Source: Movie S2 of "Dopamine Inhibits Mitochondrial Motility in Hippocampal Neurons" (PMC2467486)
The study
The authors culture rat embryonic (E18) hippocampal neurons, label their mitochondria with a lentivirus, and use time-lapse imaging to test what dopamine and drugs acting on its receptors do to mitochondrial movement in axons.

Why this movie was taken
It is the after-treatment half of a before/after pair (Movie S1 is before) with 30 nM dopamine. Mitochondria carry MitoEYFP, shown green. Neurons were imaged at 17–21 days in vitro by widefield fluorescence, 63× oil objective, 37°C. Single panel; the stated interval is 30 s, for about 2 h after the drug. The printed clock (h:min:s) runs from 00:00:00 to 01:36:24; its zero is presumably the start of the post-dopamine recording. No scale bar. The blue lines are drawn on and not explained; they probably delimit the analysed axon segment. The green objects outside them are not identified. The paper sorts mitochondria as stationary (<0.2 µm), oscillatory (0.2–2.5 µm around a point) or directional (>2.5 µm).

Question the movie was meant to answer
How do mitochondria in an axon behave during the hours after dopamine is added, and does this change over time?

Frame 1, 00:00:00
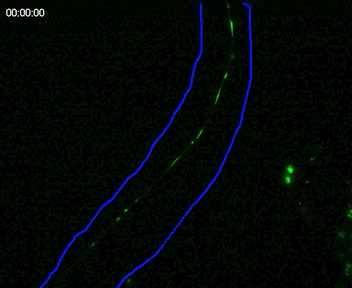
A single axon of a mature hippocampal neuron runs between the drawn lines, and MitoEYFP reveals only its mitochondria, about ten of them strung in single file along one thin, curved path. Some are elongated rods lying parallel to the axon and others are short rods or dots, with dark stretches between them that hold axon but no labelled mitochondrion. From other work, axonal mitochondria ride microtubules: kinesin-1, coupled through Miro and TRAK adaptors, carries them toward the terminals, and dynein brings them back toward the soma. At any moment most in mature axons are parked, held by anchors such as syntaphilin, where they supply ATP and buffer calcium, so local energy supply depends on which ones move and where they stop.

The experiment asks whether 30 nM dopamine, acting through its G-protein-coupled receptors, shifts that balance between moving and docked organelles. Receptor signalling could probably reach the motors, adaptors or anchors through kinases, but this label reports only mitochondrial position and shape.

At clock zero, presumably just after dopamine addition, the mitochondria are discrete and well separated, with no sign of clumping or general swelling. One frame cannot show which are moving, nor, with no soma in view, which direction is anterograde.

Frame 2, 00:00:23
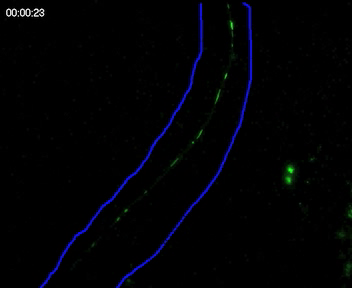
Most of this axon's mitochondria stay docked while a minority travel, the usual state of a mature axon. Over 23 s the long rods, the dot beside one of them and the pair of short mitochondria farther along keep their positions. One small mitochondrion appears to move away from that pair toward the nearest long rod, covering about one rod length. A shift along the axon while its neighbours hold still suggests motor-driven transport rather than drift of the axon, though two frames cannot show whether the run is sustained.

Near the opposite end of the segment, a small spot now sits just beyond the brightest rod. It may be a mitochondrion that was overlapping the rod and moved out, or a piece that separated from it; the interval is too coarse to tell, and the faint axon is also clearer in this frame.

This early movement cannot be credited to dopamine without the pre-drug recording.

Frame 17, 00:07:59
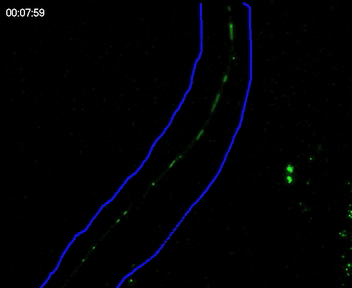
Individual mitochondria in this axon switch between docked and moving, and traffic runs both ways, while most stay parked. The small mitochondrion that left the pair comes up to the nearest long rod by about 2 min and touches it by about 4 min, so that early movement was a sustained run. Within half a minute a similar small mitochondrion leaves the same end of the rod and heads back. It passes both members of the pair by about 6 min and the parked mitochondrion beyond them by 7 min, then slows. It is probably the first mover reversing direction, though contact with the rod leaves identity uncertain.

The dot beside the next rod also holds still for about four minutes, then sets off toward the pair. It reaches the near side of the long rod at about 6 min, where another faint mitochondrion lingers, and it or that neighbour emerges on the far side by about 7.5 min and runs on.

One long rod farther back first stretches away from the pair at about 3 min, then recoils, and by 8 min extends the other way by about a third of its length, dimming as it does so.

Such one-at-a-time departures and a likely reversal suggest local release from anchors and competition between motors, probably kinesin one way and dynein the other. A uniform dopamine effect is not apparent.

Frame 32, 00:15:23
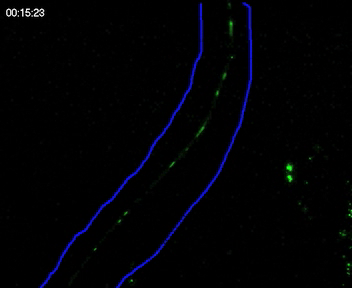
The axon redistributes its mitochondria by detaching part of a long one and carrying it along. The long rod midway along the segment resolves into two pieces by about 10 min. One stays put, while the other travels to the next rod and lies against it by about 12-13 min, leaving a longer combined profile. This could be Drp1-driven fission followed by docking or fusion, but two mitochondria lying end to end would look the same when one was pulled away, and MitoEYFP alone cannot show whether their matrices joined.

The dot seen past the rod at 8 min continues the same way and reaches the parked pair by about 9.5 min. It pauses there for a minute or more; a small mitochondrion then leaves the pair's other side at about 11 min, overtakes the next parked mitochondrion and quits the labelled stretch by about 12.5 min. The earlier runner ahead of it also drifts out that way. A faint one creeps in the opposite direction, away from the long rod nearest the pair, so traffic is uneven rather than one-way.

The other mitochondria remain nearly stationary, so anchoring persists. Motility is neither abolished nor generally increased so far, although no run starts in the last three minutes.

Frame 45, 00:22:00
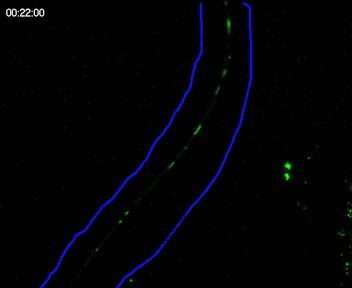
Transport in this axon has gone quiet. Over about six and a half minutes, every mitochondrion that can be followed keeps its place in the file, and none makes a clear run past a neighbour. The small faint mitochondrion that had been creeping along now sits between the same two rods throughout, so it has probably paused or docked. No obvious new traveller crosses the dark stretches either, so supply from beyond the segment also seems to have lapsed. The remaining small displacements are partly shared with objects outside the axon, so drift or bending of the axon could account for much of them.

The combined long profile looks somewhat shorter by 22 min without releasing a visible piece; tighter overlap, a shape change or focus could explain that.

This stillness contrasts with the earlier two-way traffic and would fit more anchoring or less motor activity, possibly downstream of dopamine. With so few movers, though, a chance lull is equally plausible until it proves lasting.

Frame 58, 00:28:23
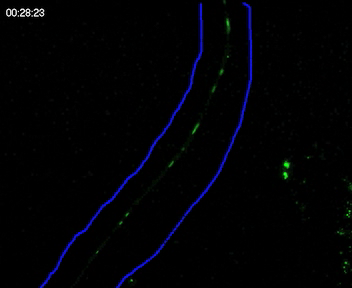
The lull in this axon persists. From 22 to 28 min, every mitochondrion keeps its order and nearly its spacing, no labelled mitochondrion visibly crosses the dark stretches, and none clearly splits or joins. The quiet period has now lasted about 13 min, which makes a brief gap between runs less convincing. The only hint of independent movement is the faint mitochondrion between the two long rods. It shifts by less than a rod length toward the rod nearer the parked pair during the first minute, then holds, so it probably remains loosely tethered or briefly engaged a motor. Neighbouring mitochondria in the curved stretch move sideways together, which fits bending of the axon plus drift rather than transport.

The rods have not rounded up or fragmented, so overt mitochondrial damage is an unlikely cause. Stronger docking or weaker motor engagement, possibly through dopamine receptor signalling, remains a reasonable guess. MitoEYFP cannot separate these, and a lack of small, mobile mitochondria entering this segment would look the same.

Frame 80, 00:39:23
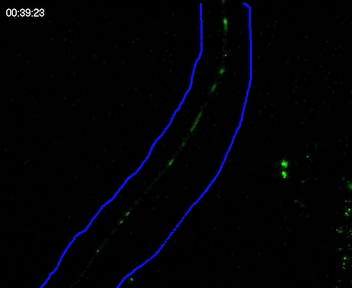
The axon keeps its mitochondria docked, but the long combined profile midway along it changes shape. Between about 32 and 34 min this profile nearly doubles in length and dims. Most of the extension is at the end facing away from the parked pair, and it then holds to 39 min. Lengthening without a visible newcomer, together with dimming, fits two possibilities: a fused mitochondrion stretched by motors while its other end stays anchored, or two overlapping mitochondria sliding into an end-to-end arrangement. The second would also explain the shortening seen by 22 min, so I now favour overlap, though MitoEYFP cannot settle it. Slight defocus may add to the dimming, but would not readily elongate one rod selectively.

No other mitochondrion clearly travels along the axon, and the faint one between the rods stays there. Long-range traffic has been sparse or absent for about 24 min, yet this local extension suggests that motors can still pull. Stronger anchoring or fewer mobile mitochondria thus seems likelier than complete motor failure; dopamine's role remains unproven.

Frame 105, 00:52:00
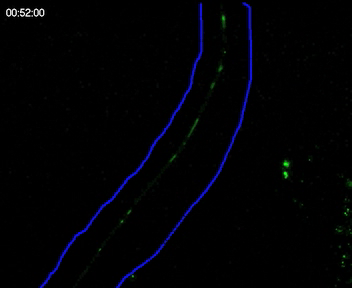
Most of this axon's mitochondria stay docked, but the long profile midway along redistributes its length toward the parked pair. Its far end draws in by about 41 min, which leaves it shorter and brighter while its total MitoEYFP signal hardly changes. Its near end then advances, mostly between 41 and 48 min, and the profile almost regains its length. By 52 min its centre has shifted by about a third of its length since 39 min, roughly halving the gap to the faint mitochondrion, yet it lies almost where it did before it stretched. The creep is therefore mostly recovery from the earlier extension, with little net travel.

The rod on the other side of the faint mitochondrion retreats the opposite way by nearly half its own length, mostly after about 44 min. The pair shifts only about half as far, so sliding of the axon explains part of this retreat and a small movement of the rod itself probably adds to it.

Shortening and re-extending at nearly constant signal fits one elastic mitochondrion pulled from either end, or two partners that overlap and slide past each other; MitoEYFP cannot separate them. Either implies weak local forces working against anchors or drag.

No labelled mitochondrion makes a long run, extending the lull to about 37 min. That makes chance alone less convincing, but one axon cannot assign the change to dopamine.

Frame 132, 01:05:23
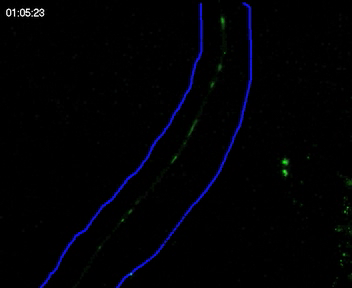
The axon stays in its docked state: over these 13 min every clearly labelled mitochondrion keeps its place in the file, and the lull in long runs reaches about 50 min. Even the long profile midway along stops creeping. It holds its gap from the faint mitochondrion ahead, which itself stays put, so the slow adjustment seen before 52 min was a limited episode, probably ended by an anchor, by the motors disengaging or by the stretch having relaxed.

The brightest rod, at the far end from the parked pair, edges toward its neighbours by a fraction of its length. The dot beside it shifts slightly the same way, so local bending or slackening of the axon is as likely as transport.

A faint spot beside the pair, on the side facing the nearest rod, becomes easier to see. It was already weakly present at 52 min in the same place and brightens gradually without travelling, so it is probably a docked mitochondrion coming into focus or slowly gaining labelled matrix, rather than a new arrival. Its stillness adds to the evidence for persistent docking.

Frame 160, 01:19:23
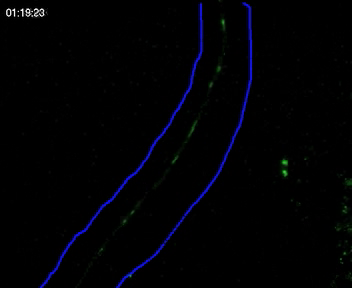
The axon remains in its docked state, and no long run is evident for about 64 min. Over these 14 min, every mitochondrion that can be followed keeps its place in the file. The long profile midway along neither creeps nor changes length appreciably, and the faint mitochondrion ahead of it stays put. The faint spot beside the pair also remains there, as a docked mitochondrion would.

The brightest rod moves slightly toward its neighbours, while the pair holds or shifts very slightly the other way. The segment therefore does not slide as a whole; local slackening or bending of the axon is enough to explain such small displacements. A faint signal at the segment's edge beyond the brightest rod is probably the mitochondrion that lay there in the first half hour, carried back into view, rather than a newcomer.

Such prolonged stillness with rod shapes preserved fits sustained anchoring or weak motor engagement better than mitochondrial damage. From about 01:12, though, strong compression refreshes faint parts of the axon only intermittently, so a brief run by a small mitochondrion could go unseen. A role for dopamine is plausible but still needs the pre-drug comparison and more axons.

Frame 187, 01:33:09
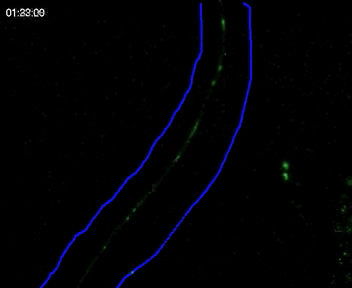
The axon remains largely docked, but one small mitochondrion breaks the stillness. A spot emerges ahead of the pair by about 01:22 and is compact and distinct by 01:24, in a stretch that looked empty before. By 01:28 it has moved more than half a long rod's length toward the nearest rod; after that it fades and shows no clear further advance by 01:33. The pair shifts by less than the spot does, and the gap between them widens, so axon sliding cannot explain all of it.

The faint spot beside the pair stays where it was, so it remains a docked mitochondrion and the traveller is a separate one. The traveller may have divided off it, passed the pair unseen or come into focus; intermittent refreshing by compression leaves its origin open.

It heads the way the first mover did, but at less than a tenth of that speed. This suggests brief motor engagement against tethers or an opposing motor, rather than a sustained run. The microtubule track and at least some motor activity therefore probably persist.

The other mitochondria keep their order and shape, and the pair, the nearest rod and the mitochondrion beyond the pair shift slightly together, as sliding of that part of the axon would produce. Long fast runs are not seen for about 78 min, which fits reduced mobilisation, though dopamine's role remains unproven.

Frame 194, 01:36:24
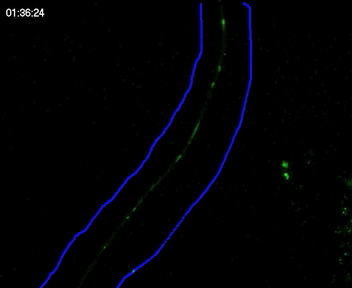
The axon ends the recording with its mitochondria docked: over these last three minutes every clearly labelled one keeps its place in the file, and none runs, splits or joins. The small traveller between the pair and the nearest rod now resolves, once the picture is refreshed, only as a weak streak along the axon, slightly nearer that rod than before. It may have crept on or paused out of focus. Its compact form minutes earlier still makes a mitochondrion there likely, but its final position is uncertain. The docked spot beside the pair remains.

Across the movie, this axon goes from sparse two-way traffic in the first 12-13 min to more than 80 min without a visible long, fast run, with only slow creeping or local shape change. Compression after about 01:12 could hide a brief run, so the lull is best supported up to then. The survival of rod-shaped mitochondria argues against gross damage. Stronger anchoring or weaker motor recruitment, perhaps through dopamine receptor signalling, fits best, but fewer mobile mitochondria entering the segment would look the same. Attributing the quieting to dopamine still needs the pre-drug recording, vehicle controls to exclude imaging stress, and more axons.

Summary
Axonal mitochondria are known to alternate between motor-driven travel along microtubules and docking, which positions ATP supply and calcium buffering. In this axon most stayed docked throughout, while the behaviour of the minority changed. During the first 12-13 min, small mitochondria ran both ways past parked neighbours. One left the pair at once, reached the nearest rod by about 4 min and probably turned back, crossing the pair and the mitochondrion beyond it by 7 min. Another set off at about 4 min, paused at the pair and, by 12.5 min, it or one like it left the segment. By 10-13 min part of a long rod had separated and moved to the next rod. No long, fast run was then seen for more than 80 min. Movement did not stop entirely: the long profile midway along stretched away from the pair at 32-34 min, drew in by 41 min and extended the other way by 52 min, ending almost where it began. A small mitochondrion near the pair moved slowly between 01:24 and 01:28. Rods kept their elongated form, arguing against gross damage. Stronger anchoring, weaker motor recruitment or fewer mobile mitochondria entering the segment could all explain the quieting.

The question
Partly. After dopamine, this axon's mitochondria changed from sparse two-way traffic to prolonged docking, with only slow or local movement. Traffic appears between 00:00:00 and 00:15:23; the rearranged file at 00:15:23 records part of it. From 00:39:23 through 01:05:23 to 01:36:24, order and approximate spacing are largely preserved, though intervening frames were needed to establish the lack of runs. The lull is firm up to about 01:12; after that, compression leaves faint parts of the axon unrefreshed for minutes, so a brief run could be hidden. The recording made before dopamine (Movie S1), apparently of the same axon, shows small mitochondria crossing the stretch between the pair and the nearest rod repeatedly over its first hour or so, including between 13 and 63 min, when the treated recording shows no clear crossing. That supports a fall in traffic after dopamine. However, clear crossings of that stretch were already absent from the last half hour or so before the drug, partly because of the same compression, and traffic resumed at the start of the treated recording, so spontaneous lulls or imaging stress are not excluded. Vehicle controls and more axons are needed. The recording ends at about 100 min, and no visible soma identifies anterograde traffic.

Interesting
1. The long rod yielded a travelling piece that joined a neighbour in profile by 13 min, and this combined profile later doubled in length and dimmed while its total signal stayed nearly constant. It could be fission followed by fusion and stretching, or overlapping partners sliding apart. Confidence in the rearrangement is high, in fusion low. Matrix photoactivation and super-resolution imaging, with Drp1 or mitofusin knockdown, would test it.

2. The long profile extended one way, recoiled and extended the other way after fast traffic had stopped, with little net travel. Opposing motors could be pulling an anchored mitochondrion from either end. Confidence in the movement is high, in the mechanism low. Syntaphilin loss should turn such stretching into travel; separate kinesin and dynein inhibition would identify the motor.

3. The pair, the nearest rod and the mitochondrion beyond the pair shifted together between 00:15:23 and 01:36:24, with spacing nearly preserved, while the brightest rod at the other end moved less and objects outside moved differently. That part of the axon probably bent or slid, carrying docked mitochondria with it. Confidence is fairly high. This could inflate "oscillatory" or "directional" counts; a second axonal marker, such as labelled microtubules or membrane, would allow correction.

